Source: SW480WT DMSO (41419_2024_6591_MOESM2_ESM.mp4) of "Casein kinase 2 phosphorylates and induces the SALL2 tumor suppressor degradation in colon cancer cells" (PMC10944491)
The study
The authors study the transcription factor SALL2 and the kinase CK2 in human cancer cells. They compare SW480 colorectal cancer cells with normal SALL2 (wild-type) and SALL2 knockout cells made by CRISPR/Cas9, each given the CK2 inhibitor Silmitasertib (25 µM) or only its solvent, DMSO.

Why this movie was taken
It is the wild-type, solvent-only (DMSO) condition of a live-cell death assay; no inhibitor is present. Cells were filmed in an IncuCyte S3 with a 20x objective. Grey is the transmitted-light image; green is Sytox Green (30 nM), a dye used to mark dead cells. Single panel, one field of 0.88 x 0.65 mm. One image about every hour; the printed clock runs from 0 h to 24 h. Scale bar 200 µm.

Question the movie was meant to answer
Over 24 h in solvent alone, how do the number, shape and internal appearance of wild-type cells and the green signal behave, if they change at all?

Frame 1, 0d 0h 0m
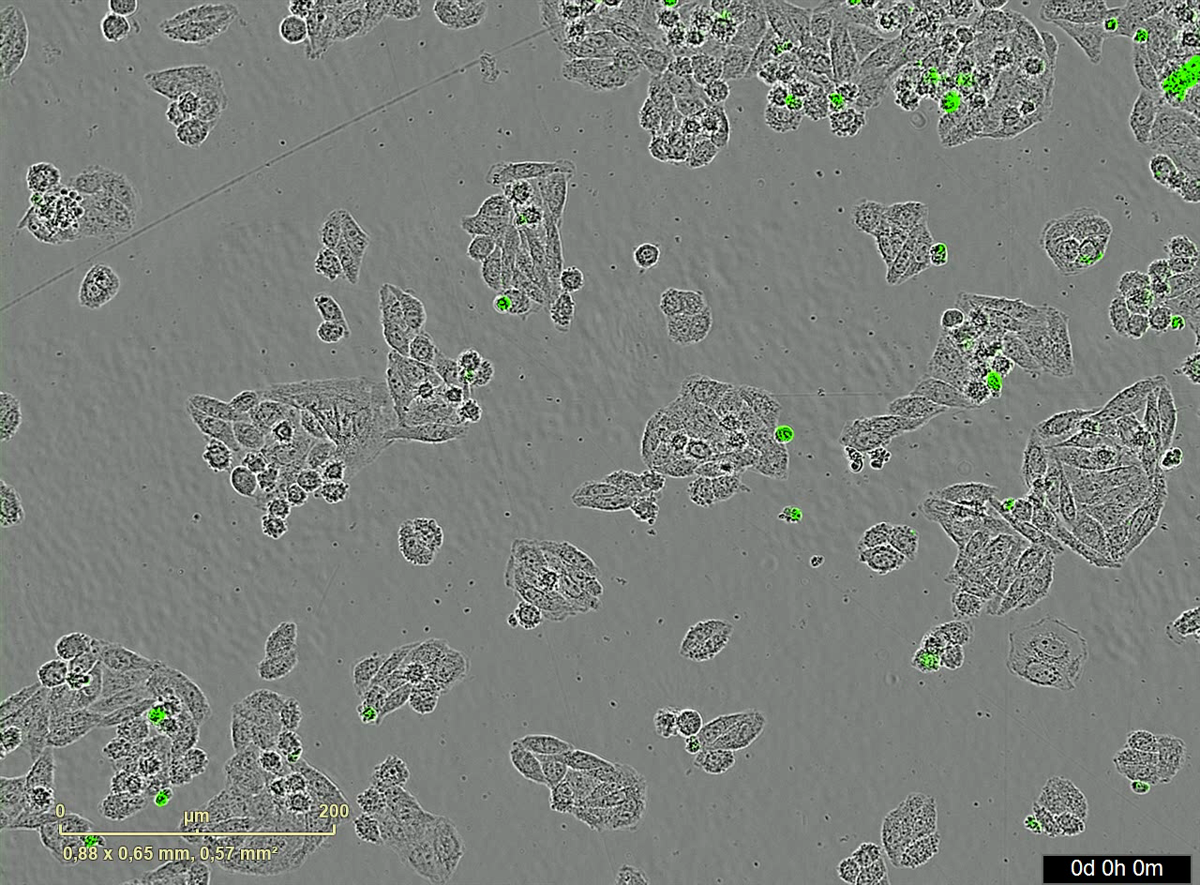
SW480 cells are colorectal carcinoma cells that grow as adherent islands, held to the plastic by focal adhesions and to each other by cell contacts, and they normally keep spreading, migrating and dividing. Sytox Green cannot cross an intact plasma membrane. It lights up on binding nucleic acid once the membrane has failed, so it reports loss of membrane integrity, whatever the route of death. CK2 is a kinase that supports survival and growth, and in other work on colorectal cancer cells Silmitasertib caused massive vacuolation and death. Here the cells have SALL2, active CK2 and only solvent, so the movie sets the baseline for growth and spontaneous death.

At the start, most cells exclude Sytox and look viable: they lie flat and polygonal in separate islands with much free surface between them, and their cytoplasm is finely granular, without widespread large vacuoles. Rounded, bright-edged cells sit on and around the islands; they could be mitotic, loosely attached or dying, which one frame cannot settle. Sytox marks a minority, mainly small, rounded or fragmented cells at island margins or on top of crowded islands, plus one dense clump, probably of dead cells. This death predates the recording and probably reflects ordinary culture turnover or handling.

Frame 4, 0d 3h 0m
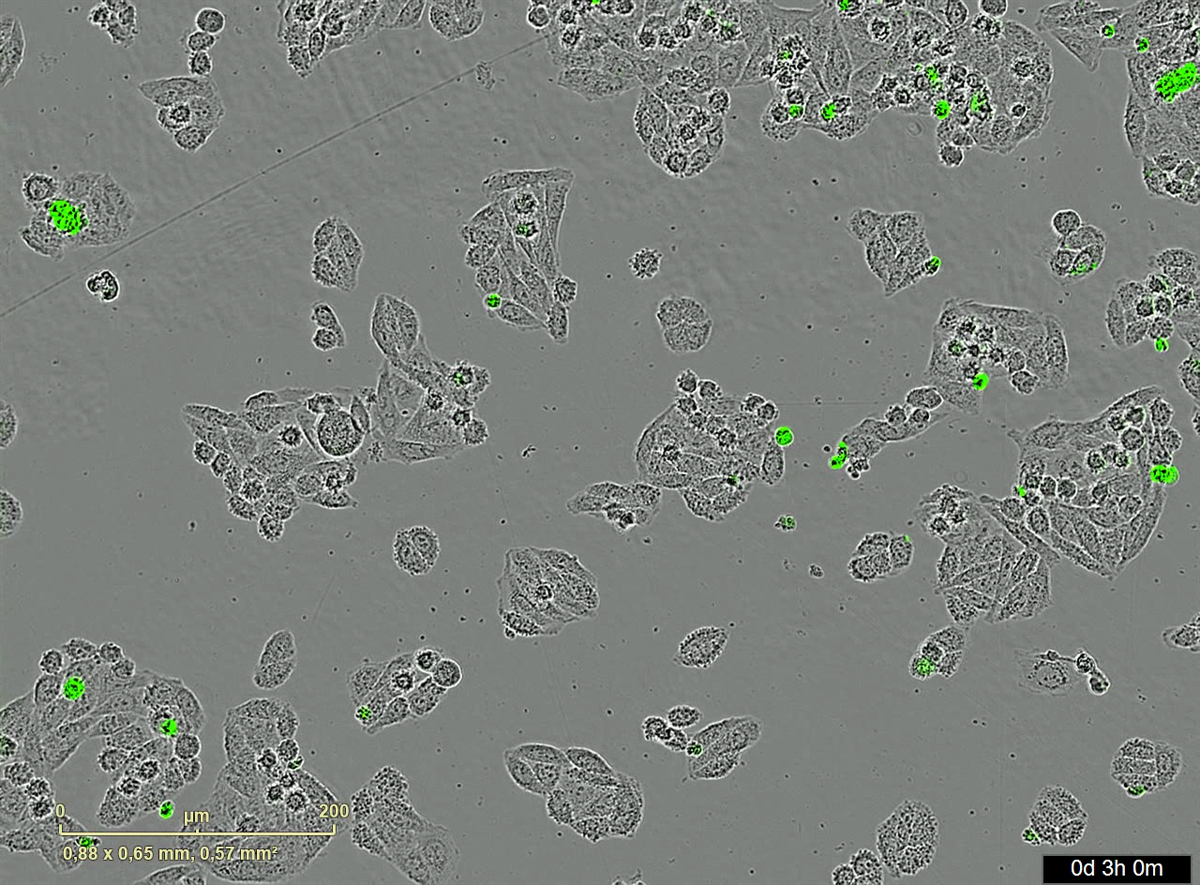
Division and spontaneous death now run side by side in these SALL2-wild-type cells, whose CK2 is not inhibited. In the island just above the large right-hand one, a smooth rounded cell excluding Sytox at 2 h is replaced by a pair of smaller round cells at 3 h, as expected if it completed cytokinesis. Rounding alone therefore does not mean death here. A giant flat cell in the large left-hand island has also drawn in over three hours, becoming a thick oval by 2 h and a big Sytox-negative sphere at 3 h; it may be entering mitosis or simply detaching.

Death proceeds in steps. One of two very flat cells lying together below the large right-hand island retracted to thin strands by 2 h and is a row of blebbed, still dye-free bodies at 3 h, while its partner stays spread. Heavily blebbed cells that excluded most dye at the start became strongly Sytox-positive by 2 h in several places, so Sytox-positive area nearly doubles between 1 and 3 h with hardly any new sites. Membrane failure thus followed blebbing, suggesting apoptosis ending in secondary necrosis. One lone oval cell broke into blebs within the first hour yet still excludes Sytox at 3 h, so the dye undercounts early death. Most cells remain attached, granular and free of large vacuoles.

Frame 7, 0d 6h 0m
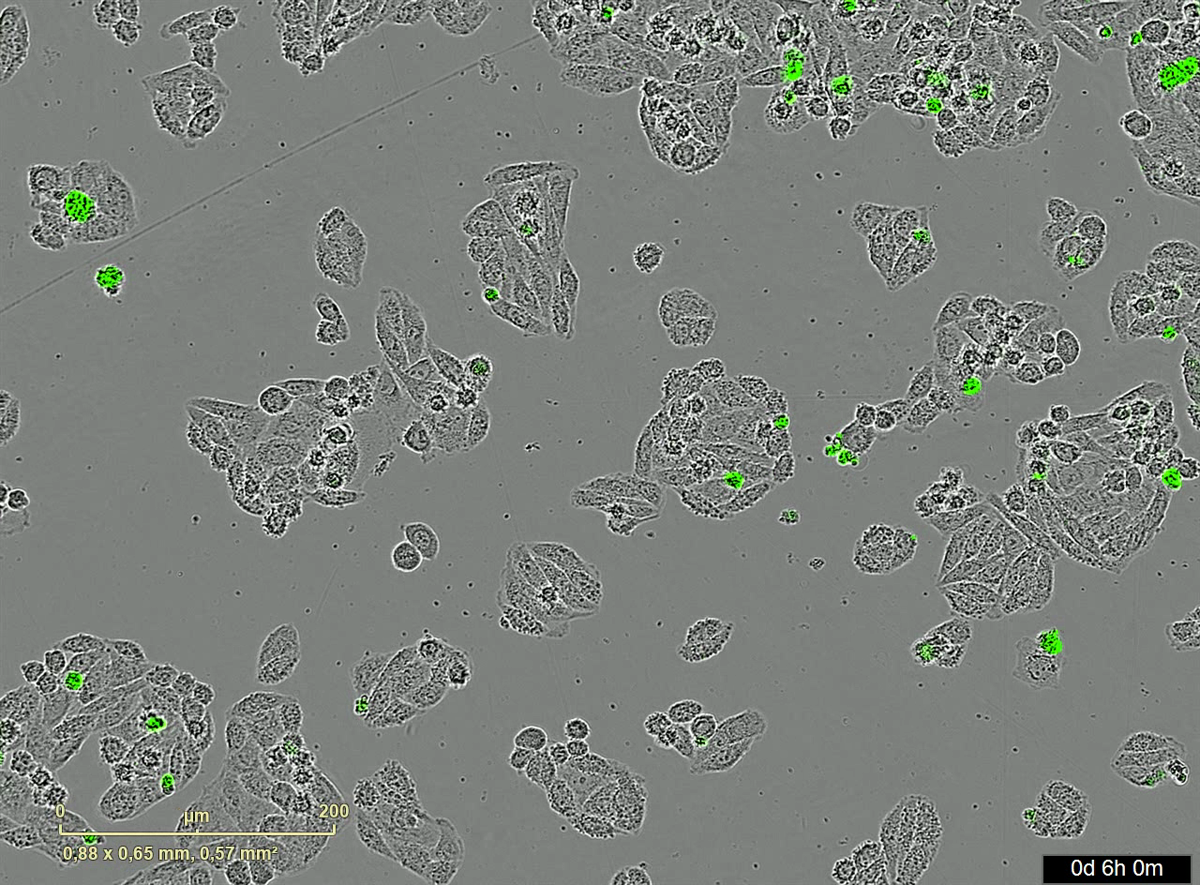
Both division and death moved forward in this baseline population. In the elongated island low in the field's centre, divisions follow one another: an inner cell became a pair by 4 h, an edge cell was already dumbbell-shaped at 5 h and two round cells at 6 h, and a neighbouring sphere seen at 5 h had probably divided by 6 h, when the next flat edge cell had rounded. All exclude Sytox, so these are probable mitoses, rounding through cytokinesis within a few hours.

The lone cell that blebbed in the first hour took up a trace of dye at 4 h and was strongly Sytox-positive by 5 h, so its membrane held for three to four hours after blebbing began. The flat cell that retracted by 2 h did the same: blebs at 3 h, a ballooned body with faint dye at 5 h and strong Sytox at 6 h, beside its still-spread partner. This lag fits apoptosis passing into secondary necrosis, a step that caspase-activated gasdermin E speeds in other cells (PMC8720079), though no caspase marker confirms it here.

The giant sphere broke up into smaller, largely Sytox-negative bodies by 4 h, yet by 6 h a broad thin sheet is spreading from the same place. Abnormal division, with part of the giant re-attaching, is therefore likelier than wholesale fragmentation. Sytox-positive cells remain a minority, and most cells stay attached and granular, without widespread large vacuoles.

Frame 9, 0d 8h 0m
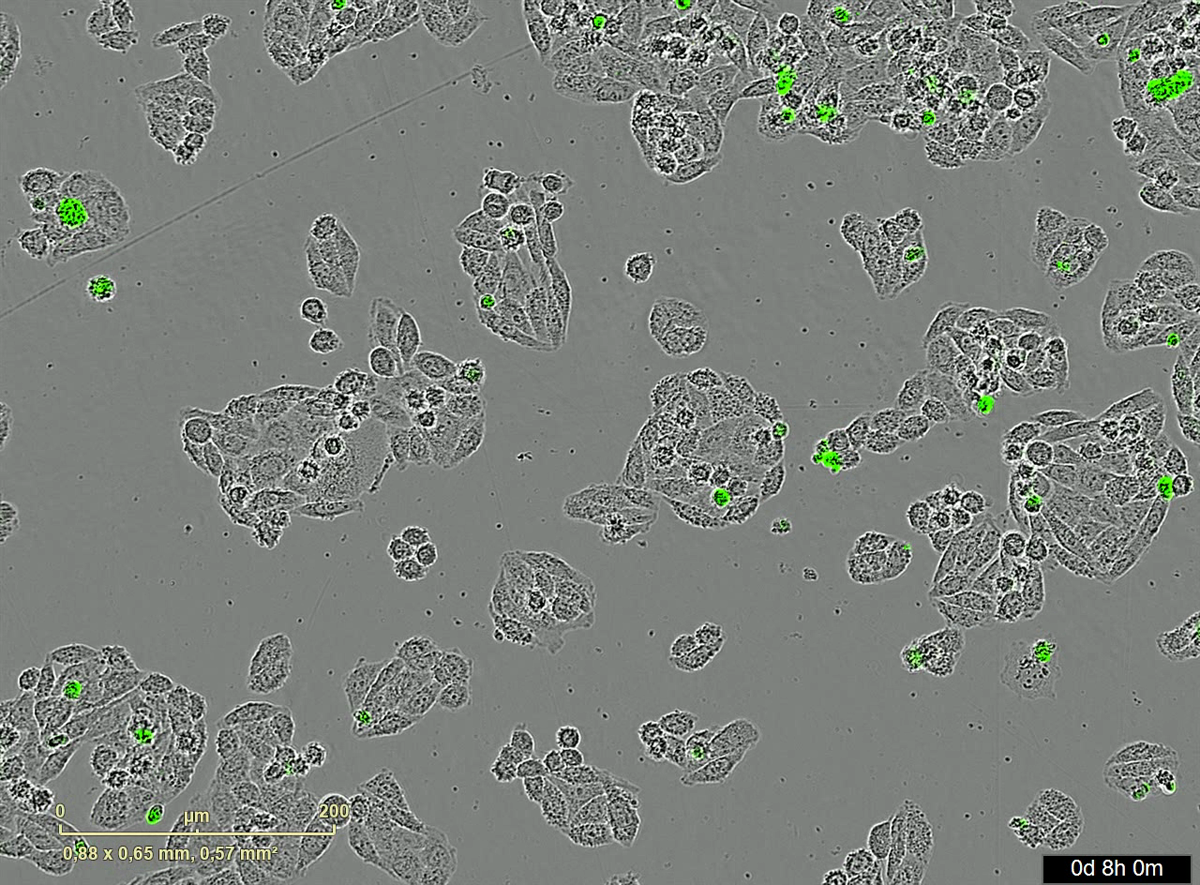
Division dominates this interval, while membrane failure adds little. The clearest case is an isolated pair of smooth cells in the open space below the large ring-like island. Between 6 and 7 h both gave way to smaller round cells, and by 8 h four sit together, so the two, probably sisters, divided almost in step, as cells sharing a birth time often do. A large oval cell at the edge of the island with the chain-like tail became smaller cells by 7 h, which had begun flattening into the margin by 8 h. A round cell on the far right island also became a pair. All exclude Sytox, so they look like completed cytokineses rather than apoptotic fragmentation.

In the ring-like island, the sheet that began spreading where the giant sphere broke up is by 8 h a giant, thin, dye-free cell, with round bodies still on it. Much of the giant's material has therefore probably re-attached alive, as after a division whose cytokinesis failed or was incomplete.

Sytox remains mostly on cells already dead. Its patch shrank on the corpse beside the lone flat cell, perhaps because DNA was degraded or debris detached, so the signal is not a strictly cumulative death count. Widespread vacuolation is still absent.

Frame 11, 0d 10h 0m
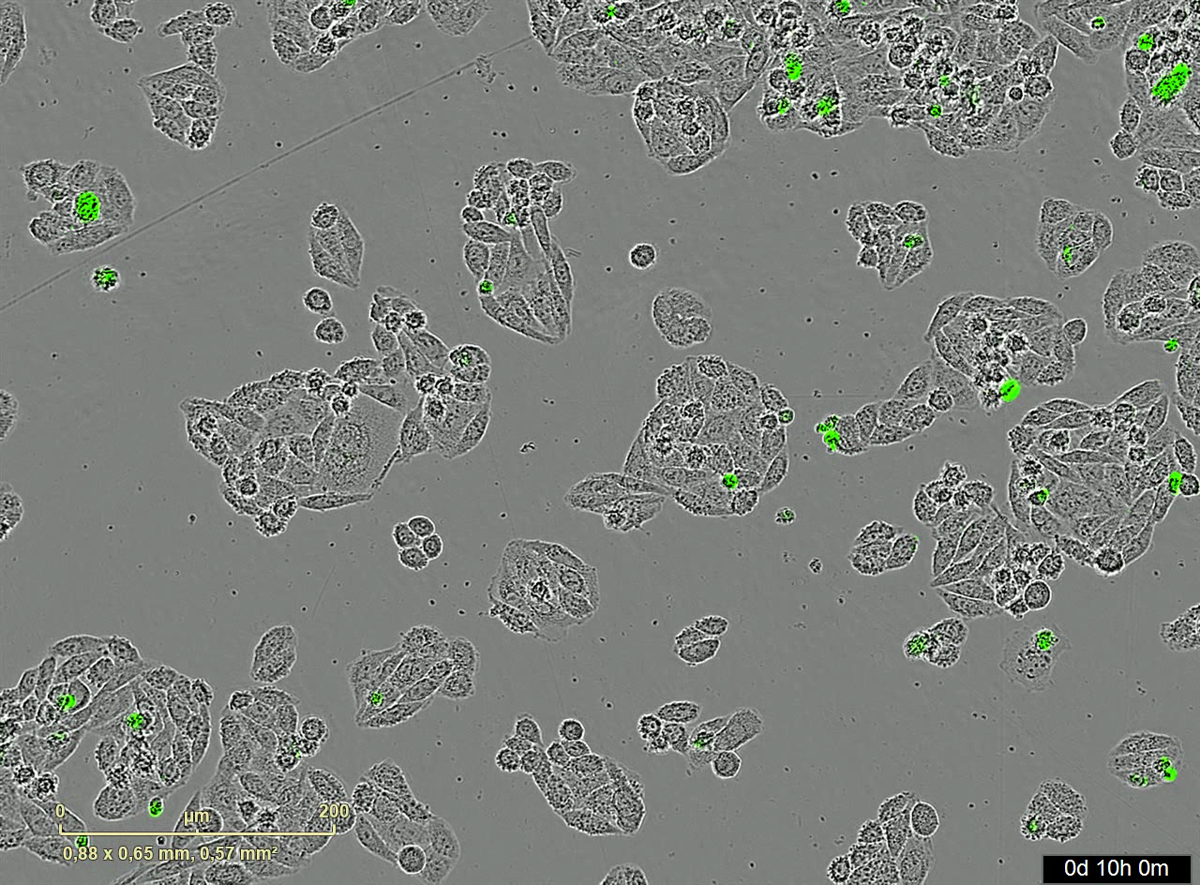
The SALL2-wild-type population keeps cycling, with cells entering mitosis while recent daughters re-spread. New smooth, Sytox-negative spheres stand out by 10 h at the base of the large right-hand island, on the upper edge of an island at the bottom of the field and beside the small elongated island next to it. Actomyosin tension, osmotic swelling and loosened focal adhesions normally produce such mitotic rounding; their fate will test that reading. In the large ring-like island, a big sphere present at 9 h has given way to smaller cells by 10 h, a probable division.

The giant flat cell of that island now shows at least three rounded outlines that look like nuclei, one large and two smaller. A multinucleate state is what a mitosis without complete cytokinesis would leave, and live imaging of other cancer lines shows that route to polyploidy (PMC6721694), but no DNA marker confirms it here.

A knot of small round cells on the upper right island at 9 h becomes flatter and more angular by 10 h, consistent with re-adhesion after division. The isolated foursome stays round and intact, so spreading speed varies. Sytox grows at a few existing sites, including the corpse below the island with the chain-like tail, but this does not amount to a wave of death. Widespread vacuolation remains absent.

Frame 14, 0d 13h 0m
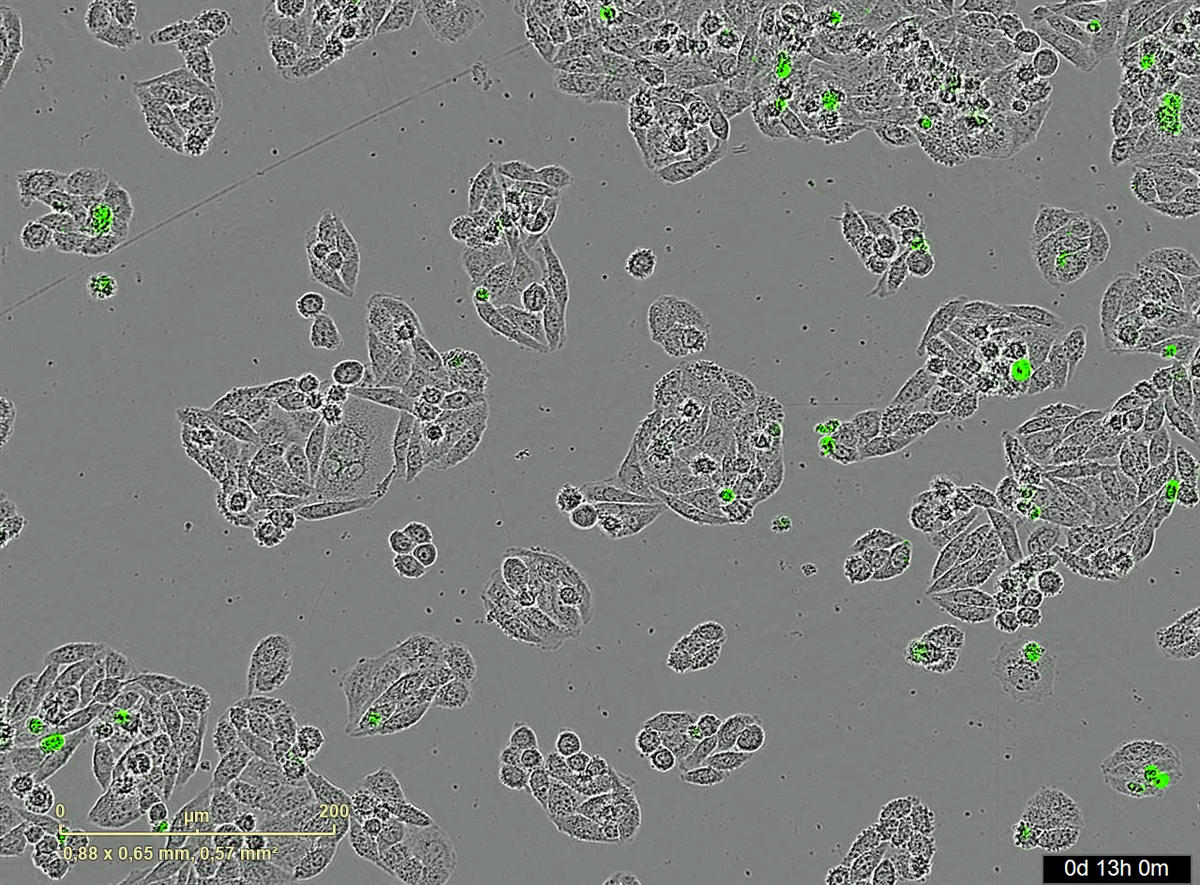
The population continues through mitosis, and the spheres flagged at 10 h now bear out the mitotic reading. The ones at the base of the large right-hand island and on the upper edge of the bottom island gave way to smaller round cells by 11 h, and at the latter a neighbour rounded at 11 h and was a pair by 12 h. The one beside the small elongated island was two cells by 11 h and two low, elongated ones by 12 h, probably re-spreading daughters. In that same small island a flat cell rounded into a large sphere at 12 h, replaced by smaller cells at 13 h. With hourly images, rounding to cytokinesis fits within about two hours, normal for an unperturbed spindle checkpoint. At the tip of the arm extending from the large central island, one cell rounded at 12 h and a smooth sphere has joined it by 13 h; whether the first has divided is not clear.

The isolated foursome still has not spread, perhaps because it lacks neighbours or adheres weakly.

The bright Sytox-positive corpse in the island with the chain-like tail shifts inward, probably carried by moving neighbours, and its signal fluctuates without spreading. Sytox-positive cells remain a minority, and widespread vacuolation is absent.

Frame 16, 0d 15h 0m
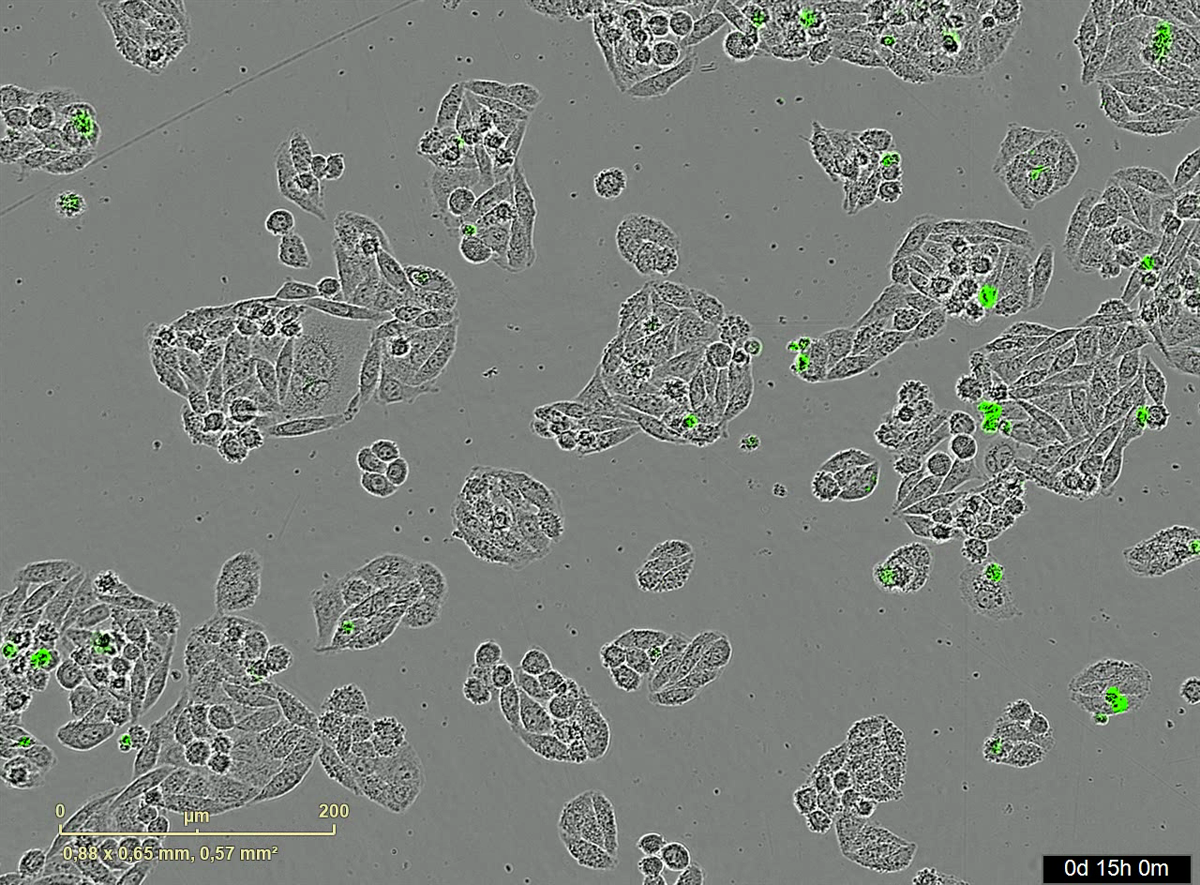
The population is still dividing, with one local burst of membrane failure. At the inner edge of the large right-hand island, a few weakly Sytox-positive bodies at 13 h became a strongly positive, lobed cluster by 14 h and stayed so. Neighbouring cells remain flat and dye-free, so this looks like a few cells completing death rather than spreading toxicity. Just below, smooth Sytox-negative spheres appear by 15 h, probably entering mitosis.

The sphere on the upper edge of the ring-like island became two smaller cells by 14 h, and one had flattened by 15 h. The two round cells at the tip of the central island's arm have given way to a cluster of smaller ones by 14 h, so both probably divided. The small diamond-shaped island gained a round pair by 15 h, another likely division. Daughters in the small elongated island are flattening back among their neighbours, and the foursome, though still compact, is beginning to press together along straighter contacts.

Widespread vacuolation is absent. The field shifted after 14 h, so whole-frame counts are not directly comparable.

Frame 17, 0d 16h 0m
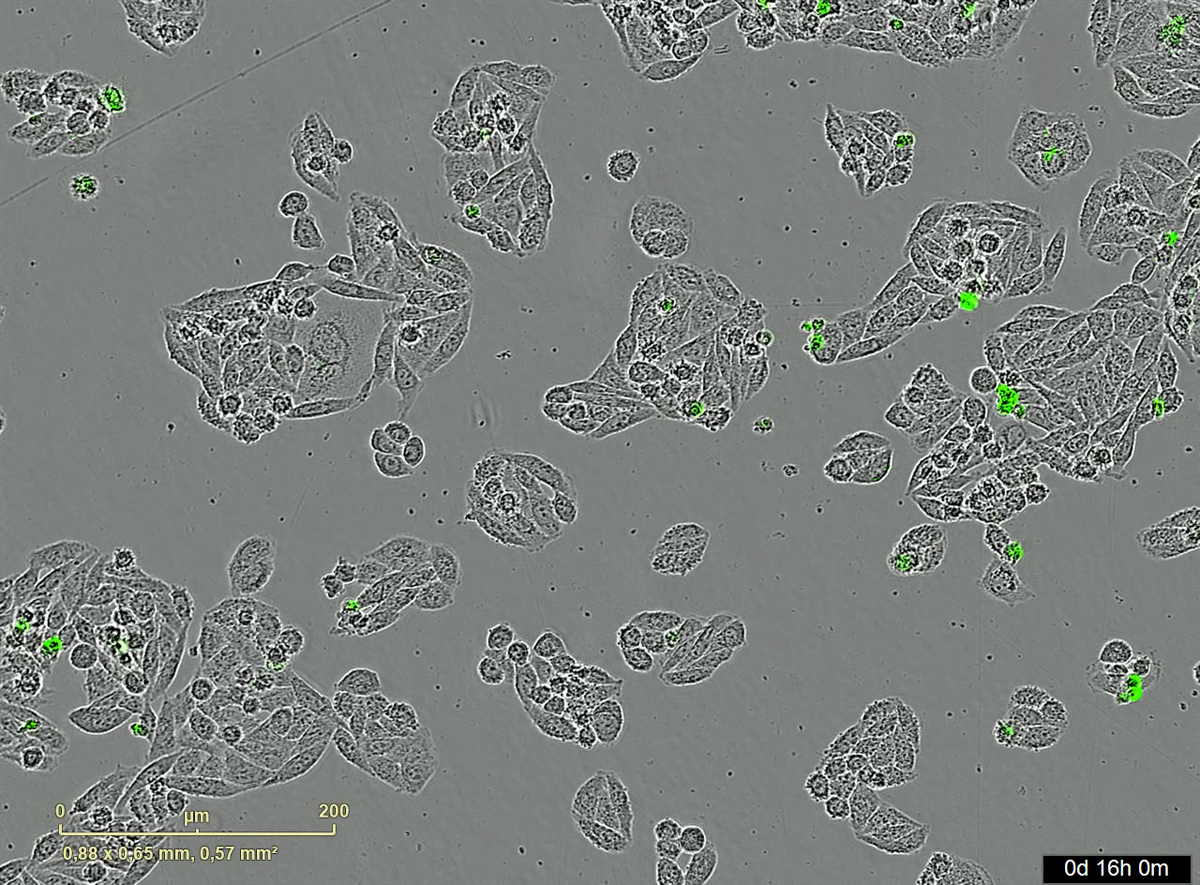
Mitosis explains most of this hour's change, while Sytox reports no new burst of death. Below the strongly Sytox-positive cluster in the large right-hand island, at least one of the smooth spheres seen at 15 h has given way to a pair of small round cells, and its neighbour is now oval and lower. All exclude dye, which supports the mitotic reading. A smooth sphere now touches the cluster itself, so a cell can round up, probably for division, right beside corpses.

The small flat island at the lower right, which carries a bright corpse, changed abruptly. It held about three spread cells at 15 h; now a large round cell and two small ones rise beside a remaining flat cell, all dye-free. The small two look like new daughters and the large one like a cell in mitosis, though contraction before death is not excluded from one frame.

The corpse on the island just above the large right-hand one moved to that island's outer edge relative to its neighbours, probably carried or pushed by living cells. Sytox-positive cells remain a minority, and widespread vacuolation is still absent.

